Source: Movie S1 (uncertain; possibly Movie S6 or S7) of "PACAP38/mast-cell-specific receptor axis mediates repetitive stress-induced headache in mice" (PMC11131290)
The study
The authors use repeated restraint stress (1 h/day for 3 days) or injection of the peptide PACAP38 onto the dura in male mice, and test whether the mast-cell receptor MrgprB2 is involved in headache-like behaviour and trigeminal ganglion activity.

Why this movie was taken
It belongs to a set of recordings of the intact, surgically exposed ganglion in live, anaesthetised Pirt-GCaMP3 mice. Almost all primary sensory neurons express GCaMP3 (green, brighter when calcium rises). If S1, it is an unstressed wild-type control with no stimulus; if S6, an MrgprB2 knockout given PACAP38, with no stimulus; if S7, a wild-type control touched on the face with a 0.4 g von Frey filament after four baseline frames. Single panel, 5x objective, 15 frames; the methods give about 4.5 to 8.8 s per frame. No clock or scale bar.

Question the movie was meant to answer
Which ganglion neurons, if any, change their calcium signal during the recording, how many, and when?

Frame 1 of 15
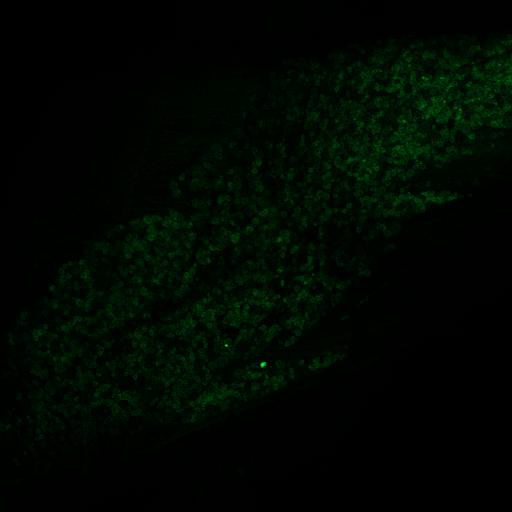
The trigeminal ganglion houses the cell bodies of sensory neurons that innervate the face and the dura. Each soma sits beside its axon's route from periphery to brainstem, so spikes generated in skin or meninges can invade it, open voltage-gated calcium channels and brighten GCaMP3 for seconds. The soma can also fire on its own when inflammatory mediators, such as those mast cells release through MrgprB2, make it hyperexcitable. The recording asks how many neurons do this, whether spontaneously or, if this is the touch trial, after the filament meets the face.

At present the population is almost entirely quiet. Many hundreds of somata are packed into the part of the elongated ganglion in view, many of them faint rings, as expected when GCaMP3 fills the cytoplasm but is largely kept out of the nucleus. Darker lanes between the cell clusters are probably axon bundles. The broadly brighter end more likely reflects focal plane or tissue curvature than activity. One soma-sized spot near a lateral edge far outshines its neighbours, with a smaller point close by. The larger could be a neuron with high calcium, either firing or damaged by the exposure; one frame cannot separate these, and only a later change in brightness would show signalling.

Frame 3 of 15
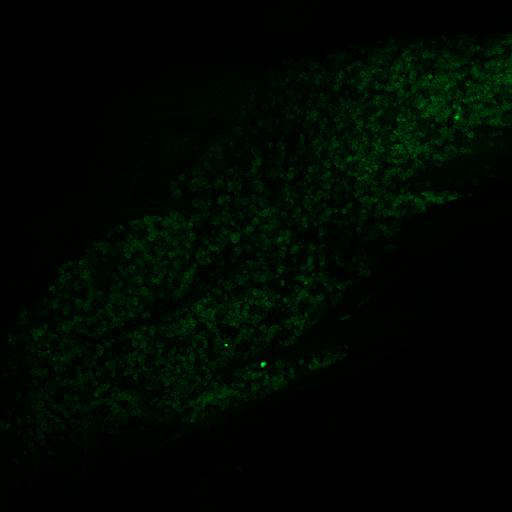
Single neurons are firing in the resting ganglion, one after another. In frame 2 a small soma beside the dark lane in the dimmer half rises to nearly twice its resting GCaMP3 level and is back at rest in frame 3. In frame 3 a soma in the brighter end, which was only a little above its neighbours in frames 1 and 2, brightens by about 60%, and a second, weaker one lights up elsewhere in that end. Each rise takes no more than one frame interval, about 4.5 to 8.8 s. GCaMP3 responds weakly to single action potentials, so short bursts opening voltage-gated calcium channels are a likely cause, with some release from internal stores possible. The tissue holds its position and sharpness across these frames, which makes motion an unlikely cause. If any stimulus is given later, this is still baseline, so the firing is best read as spontaneous.

The somata touching each active cell do not brighten with it, which gives no sign of spread between neighbours, for example through satellite-glia coupling. The soma that was bright at the start and the small point near it only flicker, which favours sustained calcium, damage or, for the point, non-neuronal fluorescence.

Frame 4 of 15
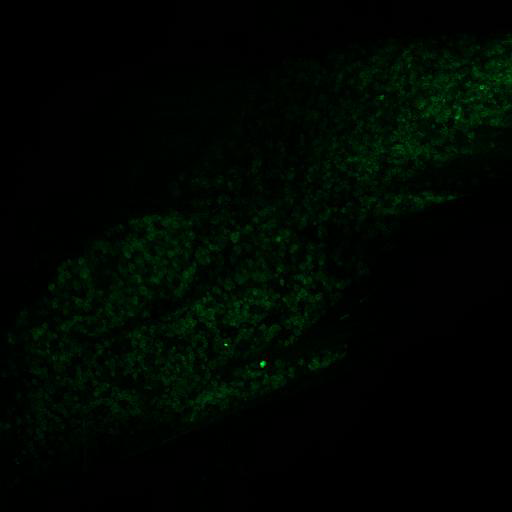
The neuron that lit up in frame 3 is clearing its calcium. Its soma has lost more than half of the rise but still stands above its resting level, as expected when membrane pumps and uptake into stores end a brief burst. Tissue in this half lost focus at the same time, probably with breathing, and the whole half dims by about a fifth. That exaggerates the decay, but it cannot explain the rise, which came before the blur.

Two other somata now stand out in the same region, one toward the ganglion's margin and one nearer its bright end. Both roughly double while the cells around them dim or hold steady, so loss of focus is a poor explanation and a burst in each neuron is more likely. They are well separated, so they are probably firing independently. The marginal one has a streaked outline, and tissue shifting during the scan could still have contributed there. No stimulus has been marked, so this too reads as spontaneous activity.

In the steadier half, neurons remain mostly quiet and the persistently bright soma holds its signal, further supporting sustained calcium or damage.

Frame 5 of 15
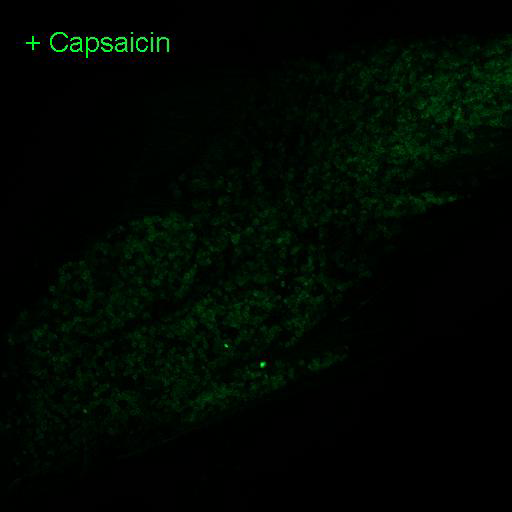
The ganglion is now being challenged with capsaicin: the movie's own label appears in this frame, so frames 1 to 4 were baseline, and my earlier framing as an unstimulated or touch trial looks wrong. A separate recording of this same ganglion carries a "+ 0.4g filament" label instead, so the labels name the stimulus. Capsaicin opens TRPV1, a cation channel found mainly in small peptidergic nociceptors. Calcium could rise in their somata through direct entry if the drug reaches the ganglion, or through arriving spikes if it was given to the face or dura; the label does not say which.

One small cell near the dimmer end has switched on, at about twice its level in the four baseline frames. It is faint, but its timing suits an early capsaicin response, although the isolated baseline events show that chance is also possible. No population response has begun. The other neurons stay at rest, perhaps because the drug has not yet reached enough TRPV1, or because too few spikes have accumulated for GCaMP3 to report. The two candidates from frame 4 are back at rest, so they were brief baseline events. The persistently bright soma remains bright, so it cannot be a capsaicin response.

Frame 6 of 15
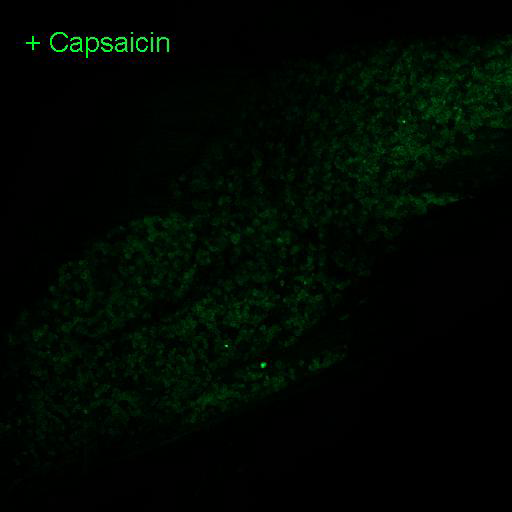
The ganglion still shows no population response one frame interval, about 4.5 to 8.8 s, after the capsaicin label first appeared. Somata across both halves keep their resting GCaMP3 level, so few if any TRPV1 neurons have yet taken up enough calcium to report. This is too early to judge a drug bathing the ganglion: in intact sensory ganglia bathed in 1 µM capsaicin, somata took about 1 to 2 minutes to respond [PMC7961361]. If the drug was applied to the face or dura instead, only the afferents serving that patch would fire. The small cell that switched on in frame 5 is dimming but still clearly above rest, which is how calcium clearance after a burst should look and makes it a more credible early responder.

A sharp point among the neurons of the brighter end also stands out. It looks smaller than the surrounding cell bodies, and the same spot brightened in frame 2, before any drug. It is therefore either a spontaneously active small cell or a bright fleck moving in and out of focus, not a new response to capsaicin. The persistently bright soma and its small neighbour are essentially unchanged, still unrelated to the drug.

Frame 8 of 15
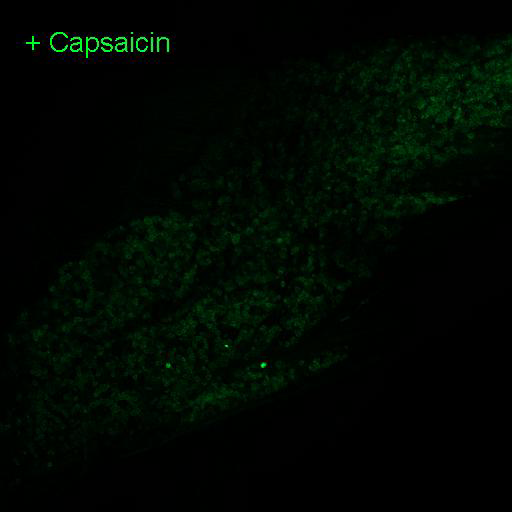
One neuron has now switched on strongly, giving the largest calcium rise so far. Its compact, soma-sized GCaMP3 signal, in the steadier half of the ganglion near the persistently bright cell, was at rest in frames 6 and 7 and is about three times brighter in frame 8. Calcium therefore rose within one frame interval, about three intervals (roughly 13 to 26 s) after the label appeared. The bright cell and its small companion have not shifted, so motion is an unlikely cause. A TRPV1 nociceptor driven by spikes from a treated patch, or by direct calcium entry, would fit, but a single cell could also be firing spontaneously, as neurons did before the label.

The small cell that rose as the label appeared has meanwhile returned to near rest in a smooth decline over about three intervals, the only other soma with a convincing time course during the label. The rest of the population stays at rest, including the brighter end apart from one small point in frame 7, so there is no sign of widespread TRPV1 activation. The sharp point from frame 6 was back near its surroundings by frame 7. A faint spot at the far dim tip is too weak to call.

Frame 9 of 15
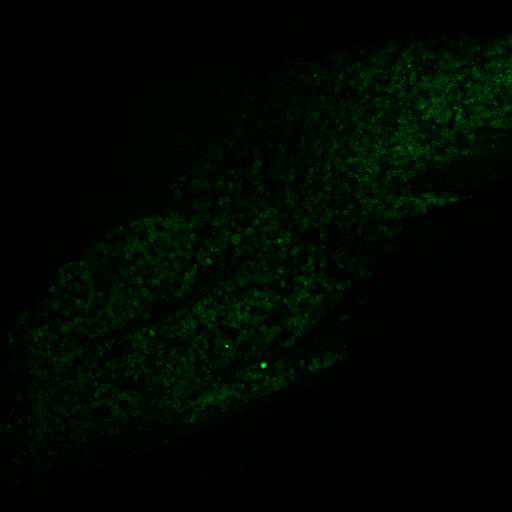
Two other neurons in the steadier half have now fired, just as the strongest one falls silent. One is a small soma beside the dark lane, at the same place as the cell that brightened in frame 2, and the other lies further toward the dim end; each about doubles its GCaMP3 signal. The first was active before any capsaicin, so its return reads as repeated spontaneous firing rather than a drug response. The second was at rest in every earlier frame, so a delayed response remains possible for it. The tissue holds its position, so motion is an unlikely cause.

The neuron that rose in frame 8 has already fallen back almost to the level of its neighbours, so its signal lasted no more than about two frame intervals, as expected for a short burst followed by calcium clearance. That brevity does not rule out capsaicin: in another capsaicin-labelled recording from this study, neurons that brighten at the label also mostly fade within a frame or two. What that recording shows and this one lacks is number, more than a dozen somata within three frames. The label has also disappeared, which may mark the end of application, though the movie does not say whether the drug was removed.

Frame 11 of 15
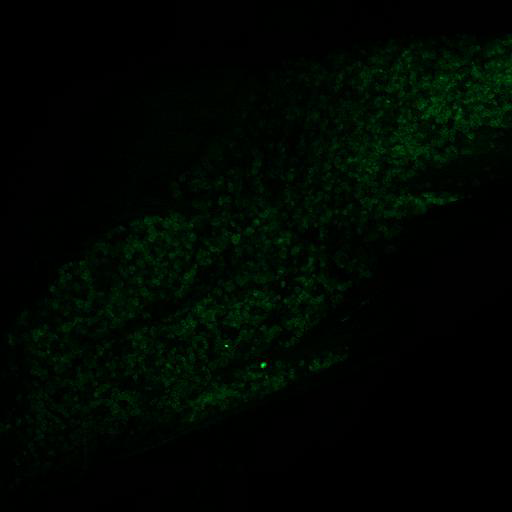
The ganglion's neurons stay at rest over these two intervals, about 9 to 18 s, and no delayed wave of activation builds. The two somata that fired in frame 9 are back at their resting level by frame 10 and stay there in frame 11, so each event was a brief burst followed by calcium clearance within one interval. The neuron that rose in frame 8 keeps a faint remainder above its rest in both frames, which could be slow calcium clearance or a few further spikes. No other soma stands clearly above its own baseline.

The persistently bright cell and its small companion still do not decay. Both are also present and steady in a separate recording of this same ganglion, so sustained calcium, damage, strong expression or, for the point, non-neuronal fluorescence remains likelier than firing.

If capsaicin acted only on a peripheral patch, the afferents serving it have by now produced few visible responses. If it had to penetrate the ganglion, a response could still be on its way, since somata in bathed ganglia took 1 to 2 minutes in other work [PMC7961361].

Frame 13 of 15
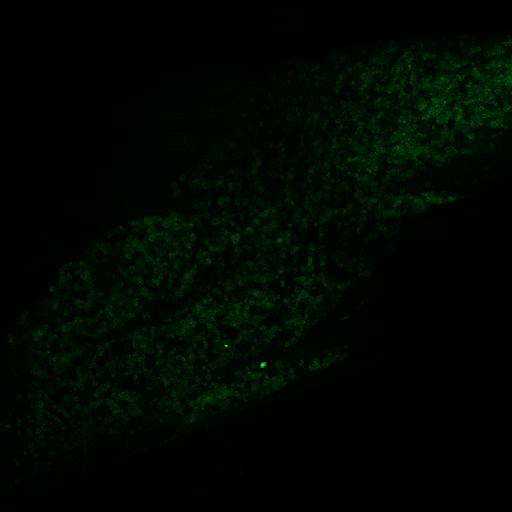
One neuron in the middle of the ganglion, between the two halves, probably fired a brief burst in frame 12. Its soma is only modestly brighter than its neighbours at rest in frame 11, gains about 75% as a small ring around a darker centre, and is back at rest in frame 13, so the rise and the decay fit within two frame intervals, about 9 to 18 s. The ring is what GCaMP3 in the cytoplasm but not the nucleus should give, which makes this a more convincing neuron than the earlier sharp points. Surrounding cell outlines stay in place, so motion is a less likely cause, though a single frame cannot exclude it.

The event comes about three intervals after the label disappeared and the somata touching the cell stay dim; a faint spot a few cell widths away brightens in the same frame but is too weak to show spread. Spontaneous firing therefore seems likelier than a response to the stimulus. Faint points in the brighter end in frame 12 are too weak to count. The rest of the population stays quiet, and the persistently bright cell is essentially unchanged.

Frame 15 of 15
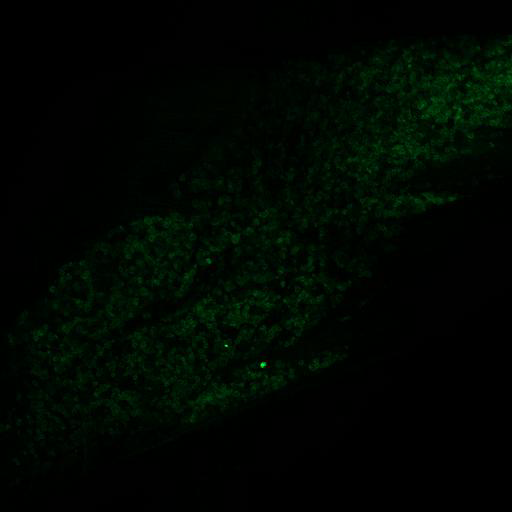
A neuron that has fired before fires again as the recording ends. The small soma beside the dark lane between cell clusters, in the steadier half, is at rest in frames 13 and 14 and about doubles in frame 15, at the same place where it brightened in frames 2 and 9. Its bursts are 6 to 7 intervals apart, roughly 27 to 61 s, and the two earlier ones were over within one interval. Nearby cell outlines hold their places, so motion is an unlikely cause. Because it was active before the label appeared, it is best read as a spontaneously active neuron rather than a delayed capsaicin responder, although the movie stops before this last event decays.

Its neighbours stay quiet, and the brighter end shows only small texture changes that fit tissue or focus shift. Across the movie, brief single-soma events occur before, during and after the label, at no higher rate while it is shown. The best candidates for a capsaicin response are the faint cell that rose in frame 5 and the strong one in frame 8. This looks like sparse, asynchronous activity in a mostly silent ganglion, with no coordinated response to the stimulus.

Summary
Trigeminal sensory neurons report facial and dural stimuli as spikes. When spikes invade the soma, or arise there, voltage-gated channels admit calcium and GCaMP3 brightens until pumps and stores clear it. Over about 63 to 123 s, this ganglion stayed almost silent as a population while single neurons fired brief, isolated bursts. Before any label, a small soma beside the dark lane brightened in frame 2, one in the brighter end rose in frame 3 and decayed over the next two frames, and two more appeared in frame 4. A "+ Capsaicin" label shows from frame 5 (18 to 35 s) through frame 8 and is gone by frame 9. A faint cell rose as the label appeared and declined over about three intervals, and one neuron brightened about threefold in frame 8 (32 to 62 s). No population response followed. The frame 2 soma fired again in frames 9 and 15, a further neuron fired in frame 9, and another in frame 12 (50 to 97 s). One cell stayed bright throughout without a transient.

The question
Largely answered. About eight neurons gave a believable calcium rise, first seen in frames 2, 3, 4 (two cells), 5, 8, 9 and 12; one of them fired three times. Most rises last a single frame, the frame 4 pair appeared as tissue lost focus, and weaker points in frames 1, 2, 3, 6, 7 and 12 are not counted, so the number is approximate. Events were no more frequent while the label was shown than before or after. Only the frame 5 and frame 8 cells first rise during it, and at that rate either could be spontaneous. The label contradicts the "no stimulus" description, but this is not the touch trial: another recording of the same ganglion carries the 0.4 g filament label. If that one is S7, this is probably S1, the unstressed wild-type control.

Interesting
1. If capsaicin was really given, the near absence of activation is notable, because in two other recordings of this study with the same label several somata brighten as the label appears, and in one more than a dozen do so within three frames. Low baseline sensitivity in an unstressed animal would fit, but the groups of those recordings are not known here, and the drug may have reached only a small patch. Somata in bathed ganglia took 1 to 2 minutes to respond [PMC7961361], so slow penetration is also possible. I am confident of the quiet but not its cause. Capsaicin applied directly to the ganglion and followed for longer, then high potassium, would test this.

2. One neuron fired before the label and twice after it, 27 to 61 s apart, while the somata touching it stayed dim. This probably reflects an independent spontaneously active neuron, with moderate confidence given the slow sampling; the same soma was flat in the filament recording. Faster, longer recordings, with lidocaine on the nerve or gap-junction blockers, could show where firing starts and whether coupling matters.

3. The persistently bright cell changes little in any frame and is bright again in the filament recording, so its signal outlasts this movie. It may hold sustained calcium after surgical damage, be strongly expressing or be autofluorescent. I am sure of its persistence but not its cause. A viability dye, a calcium-independent marker or later stimulation would distinguish these.

